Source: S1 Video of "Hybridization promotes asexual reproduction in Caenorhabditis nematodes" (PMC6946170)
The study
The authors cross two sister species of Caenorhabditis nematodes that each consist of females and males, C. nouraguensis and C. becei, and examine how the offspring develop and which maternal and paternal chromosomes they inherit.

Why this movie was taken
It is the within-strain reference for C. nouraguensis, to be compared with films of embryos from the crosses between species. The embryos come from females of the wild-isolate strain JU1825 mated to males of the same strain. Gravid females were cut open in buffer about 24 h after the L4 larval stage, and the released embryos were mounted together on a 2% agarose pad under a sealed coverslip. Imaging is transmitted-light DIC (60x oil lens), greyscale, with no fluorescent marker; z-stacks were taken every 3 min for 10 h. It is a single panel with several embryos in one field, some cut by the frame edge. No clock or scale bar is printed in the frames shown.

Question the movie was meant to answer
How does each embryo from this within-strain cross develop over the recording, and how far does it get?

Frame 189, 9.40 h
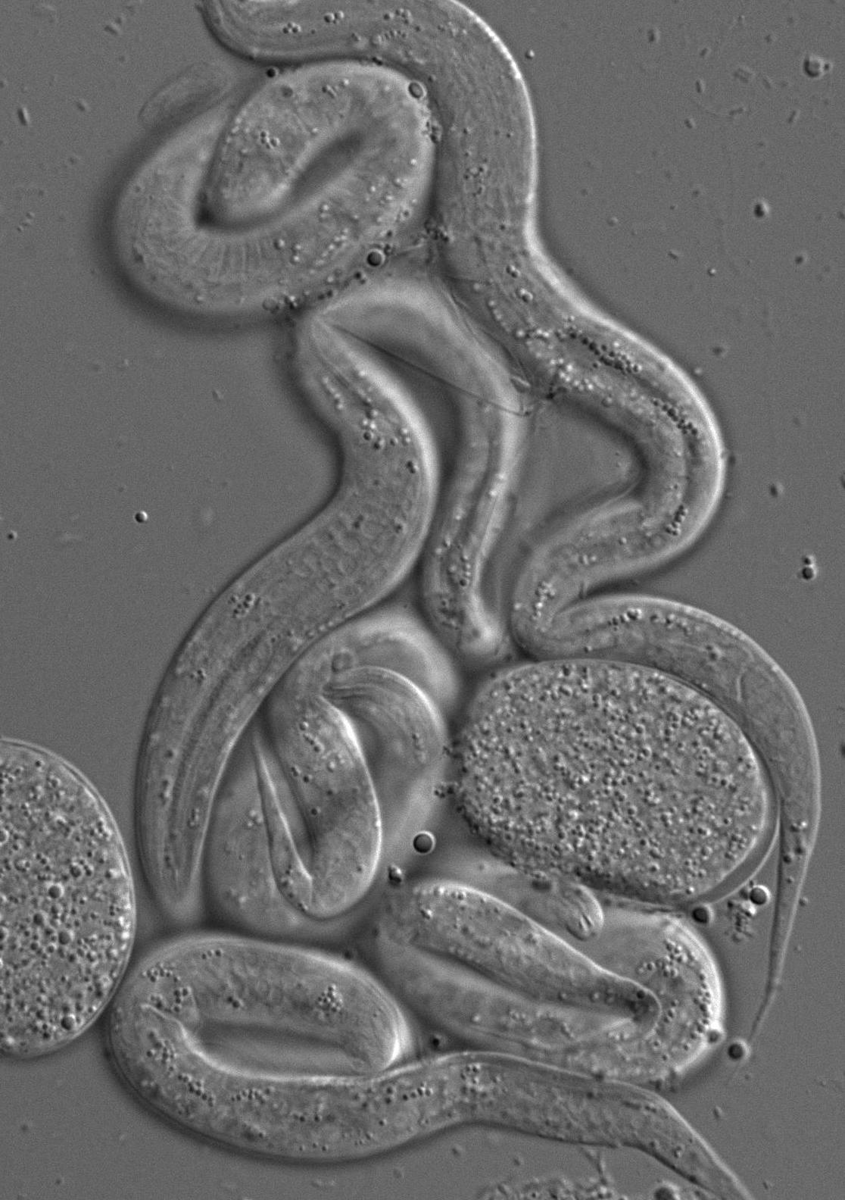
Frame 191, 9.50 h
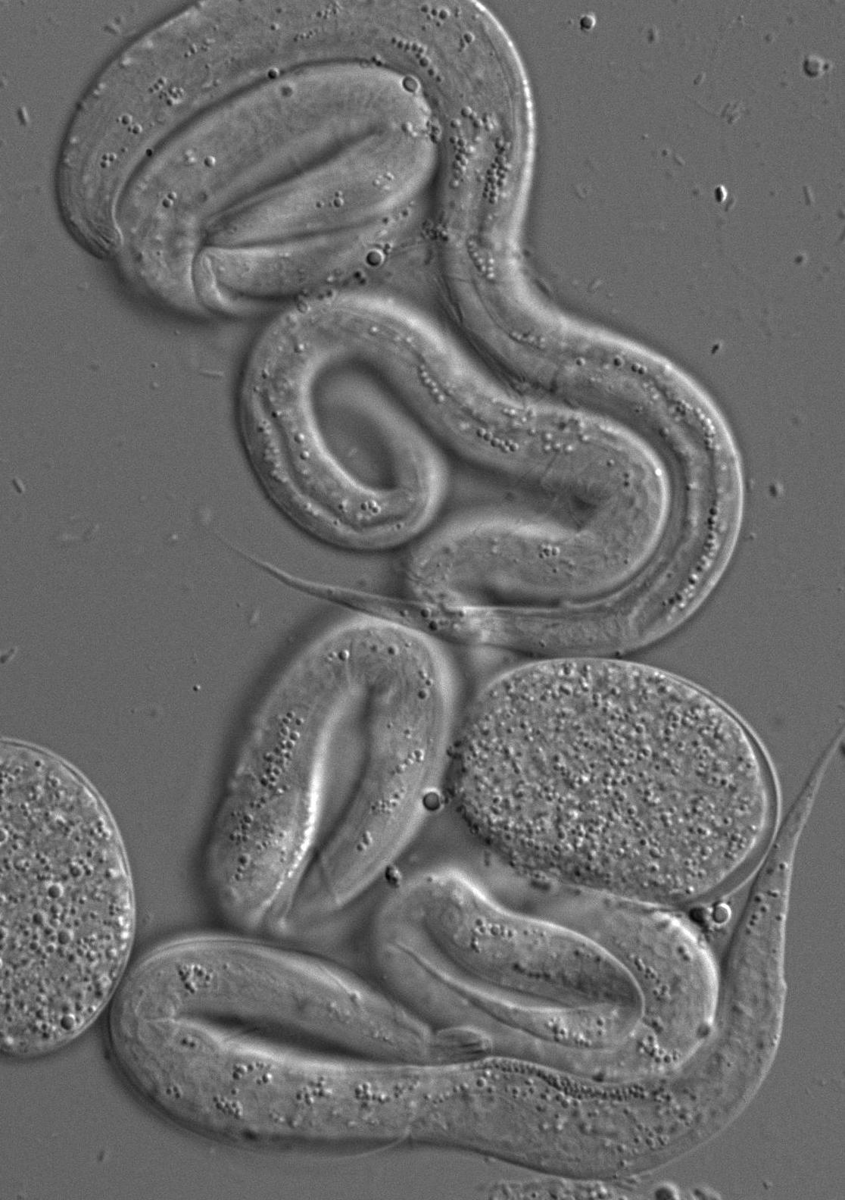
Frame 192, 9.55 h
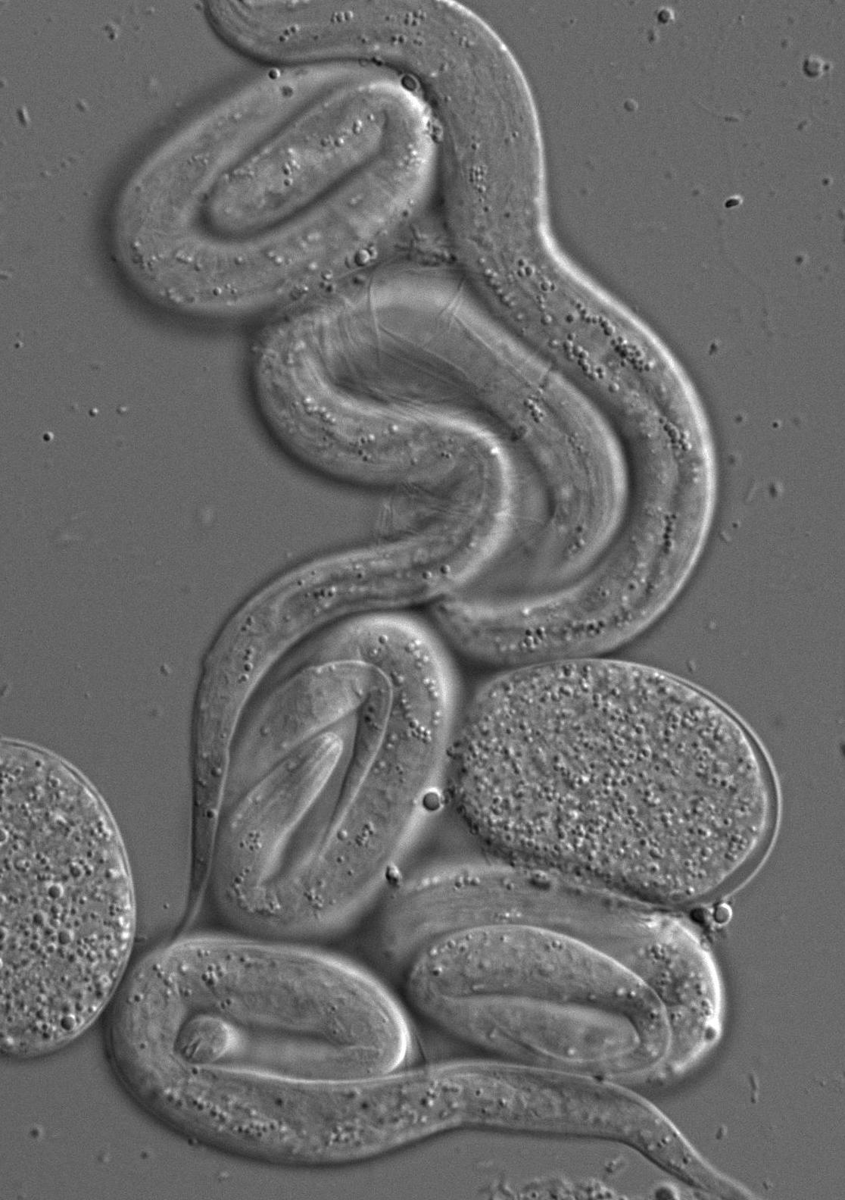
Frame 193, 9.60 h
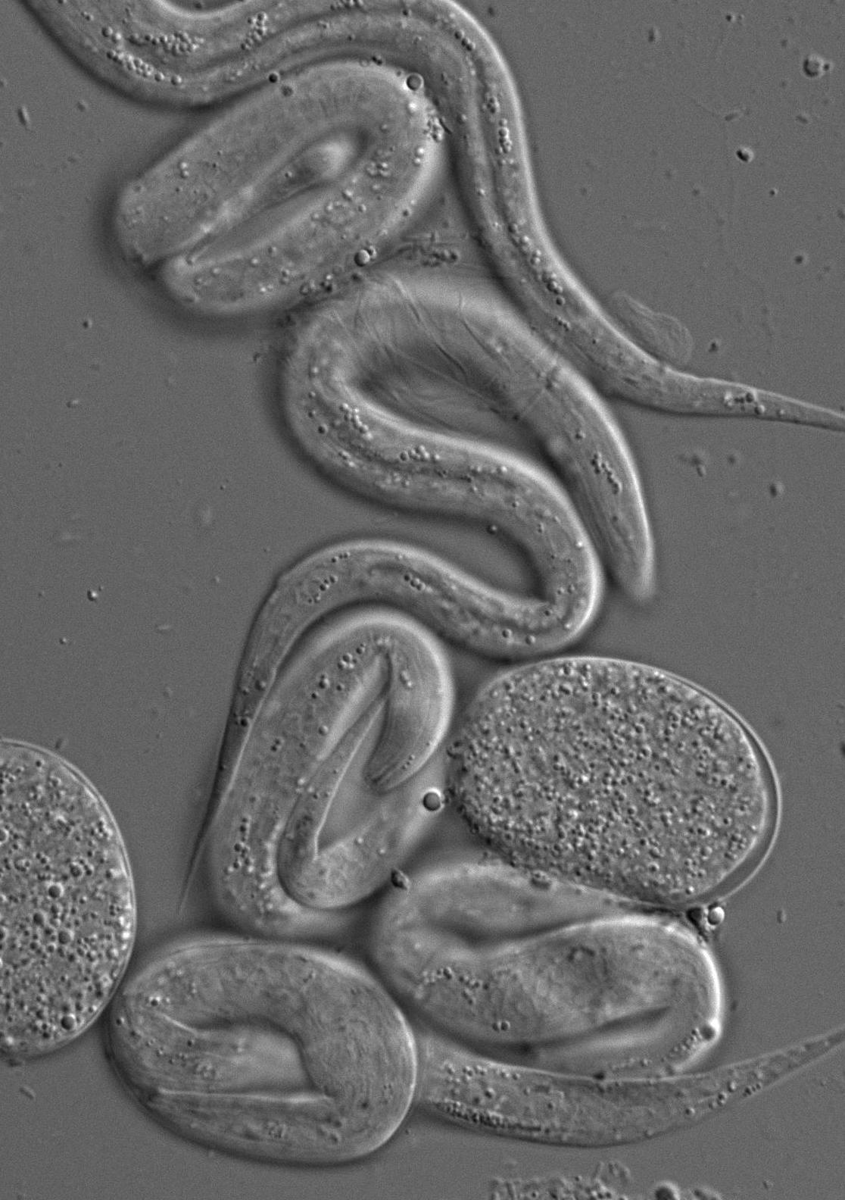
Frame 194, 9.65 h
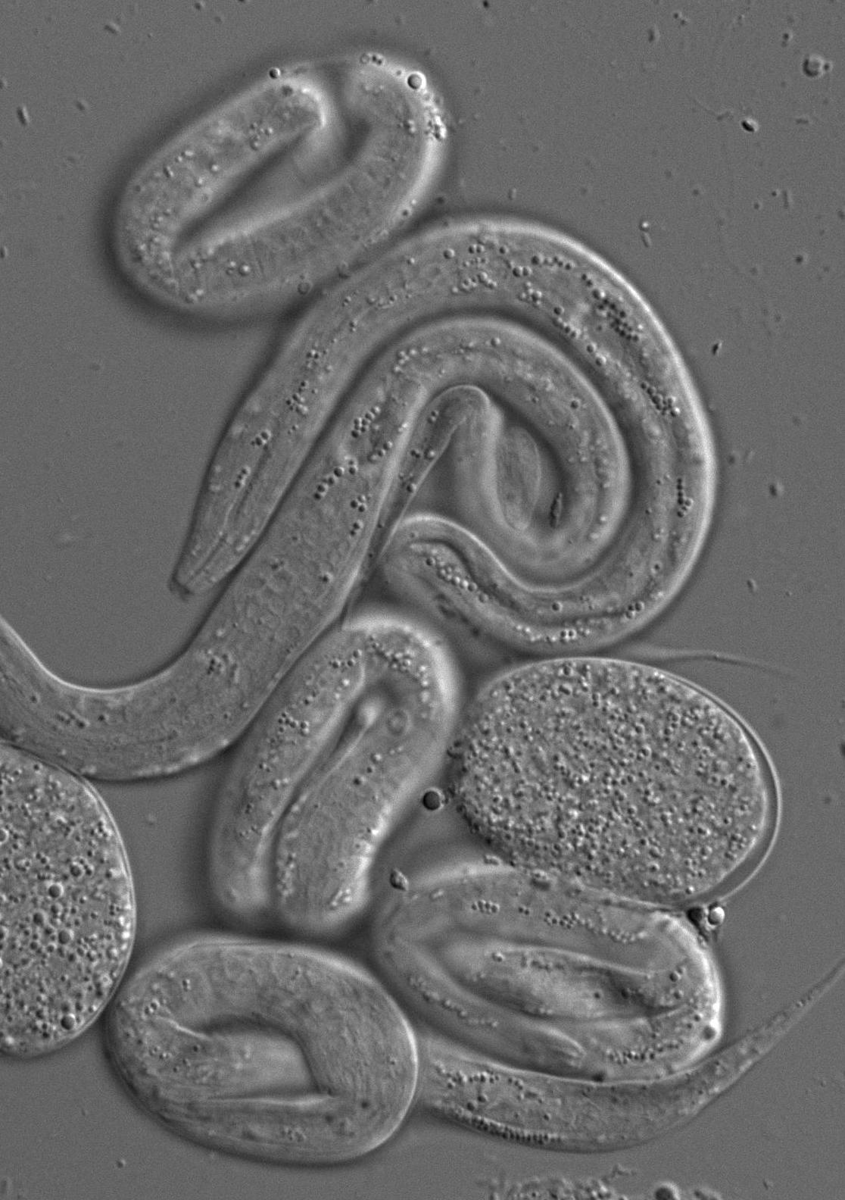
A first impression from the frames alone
Tail-first hatching becomes a hairpin exit, with both ends out and the mid-body held. The tail end emerges first (9.40 to 9.50 h). From about 9.75 h the front also comes out on the same side, so by 10.00 h both ends lie outside while a folded mid-body stays at the shell site. The two leaders came free within one or two frames of visible emergence; this animal is not free after 0.6 h. A guess is that a small side opening lets a fold be trapped, because two body widths must share one gap. The failure would then be geometric rather than weakness, since the animal still makes large bends.

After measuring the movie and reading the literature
One worm slow to leave its eggshell
One of three worms seen hatching put its tail out of the egg first and its head out later, and after 36 minutes its folded middle was still in the eggshell when the film ended, for reasons the film cannot settle.

What cannot be tested comes first. The film has one focal plane per time point, no shell label, one larva with a known tail-first exit, and ends at 10 h. The cause of the delay is therefore open, and one check went against the proposed cause: a neighbouring larva also had both ends out with a loop at its shell site at 9.15 h, and was clear about four frames later.

What is seen is firm. Of three larvae that hatch in this C. nouraguensis film, one does not get away. It is enclosed at 9.35 h; at 9.40 h its tail lies outside one pole while the head is inside. The head pokes out at 9.50 h, earlier than the first reader noted, is back inside three minutes later, and is out for good from 9.80 h. At the end the tail has been out for 36 min and both ends steadily for 12 min, with the mid-body still folded at the egg site.

The shell is still there: a fine arc stands off the body below the animal in three frames, and the tail-side flank is dented at nearly the same place for five frames. The fold moves 1-2 px over the last four frames while the ends move more.

I think a temporary snag at a limited opening near the pole is the best reading (about 50%). Two measurements bear on the geometry. The limbs together narrow from about 145 to about 125 px at the dent, as a tight margin would do; but what is probably the upper shell wall stands clear of the front limb, so the gap is not shown to be full (by eye). Pressure from coverslip, agarose and touching eggs, or a slow ordinary exit cut off by the end of filming, remain real rivals. Exit order as the cause gets about 15%.

It does not repeat: in the C. becei film four of four larvae leave within one or two frames, though their exit order could not be scored. S4 shows no hatching in the frames sampled.

The source paper cites the film only for viability, and the figures and supplements opened show no hatching. The nearest account I read, of Pristionchus and C. elegans hatching, describes ramming of the shell and mutants that fail to leave, but no trapped fold. This is one more case of delayed hatching, of modest interest. Seconds-per-frame films with a labelled shell, with and without coverslip, scoring exit order against release time, would decide.

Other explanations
(1) Confinement by sealed coverslip, agarose pad and two touching eggs holds the fold: about 20% as main cause. For: mount as in Methods, animal wedged between neighbours. Against: 2 of 2 other S1 hatchers and 4 of 4 in S2 left in the same kind of mount.
(2) A slow but ordinary exit cut off by the end of the film: about 20%. For: only 12 min with both ends steadily out; second embryo passed through a similar pose. Against: tail out for 36 min, fold still over the last four frames.
(3) Poorly softened shell (for example weak hatching-enzyme action): about 7% as a separate cause; it would also give a limited opening, so it cannot be separated from the best reading here.
(4) Weak or abnormal larva: under 3%; it makes large bends and repeated head thrusts.
(5) Overlap or optical artefact: under 3%; both ends can be followed to one body.

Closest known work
Nearest opened: PMC4177371 (passages): Pristionchus and C. elegans followed by DIC to hatching; Pristionchus turns rapidly and rams the shell; some moulting mutants inferred unable to hatch. Same: worm's own movement at hatching and individuals that fail to leave. Different: no exit order or trapped fold in those passages. PMC5225516 (passages): Heterodera juvenile makes a slit near a pole; same polar exit, made with a stylet, no snagging in those passages. PMC8174485 (passages): cites hatching delay after chitinase knock-down; enzyme, not geometry. PMC2575399 not opened: schistosome hatching. What is left as new: a single filmed wild-type larva with recorded tail-first order, head retraction and a fold left in the shell. Ten searches of titles and abstracts do not cover older hatching literature.

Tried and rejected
Automatic contour trace of the dent failed on granules, discarded. Head-segment template match too weak (r 0.26-0.45), not used. Hairpin exit unique to the delayed animal: rejected, second embryo shows it at 184. Gap filled by two body widths: not established; limbs span about 125 px at the dent, but the upper shell wall seems to stand clear. Repeated frames or drift: none. A second case in S2: none. Exit order in S2 and in the second S1 embryo cannot be scored at 3-min sampling.

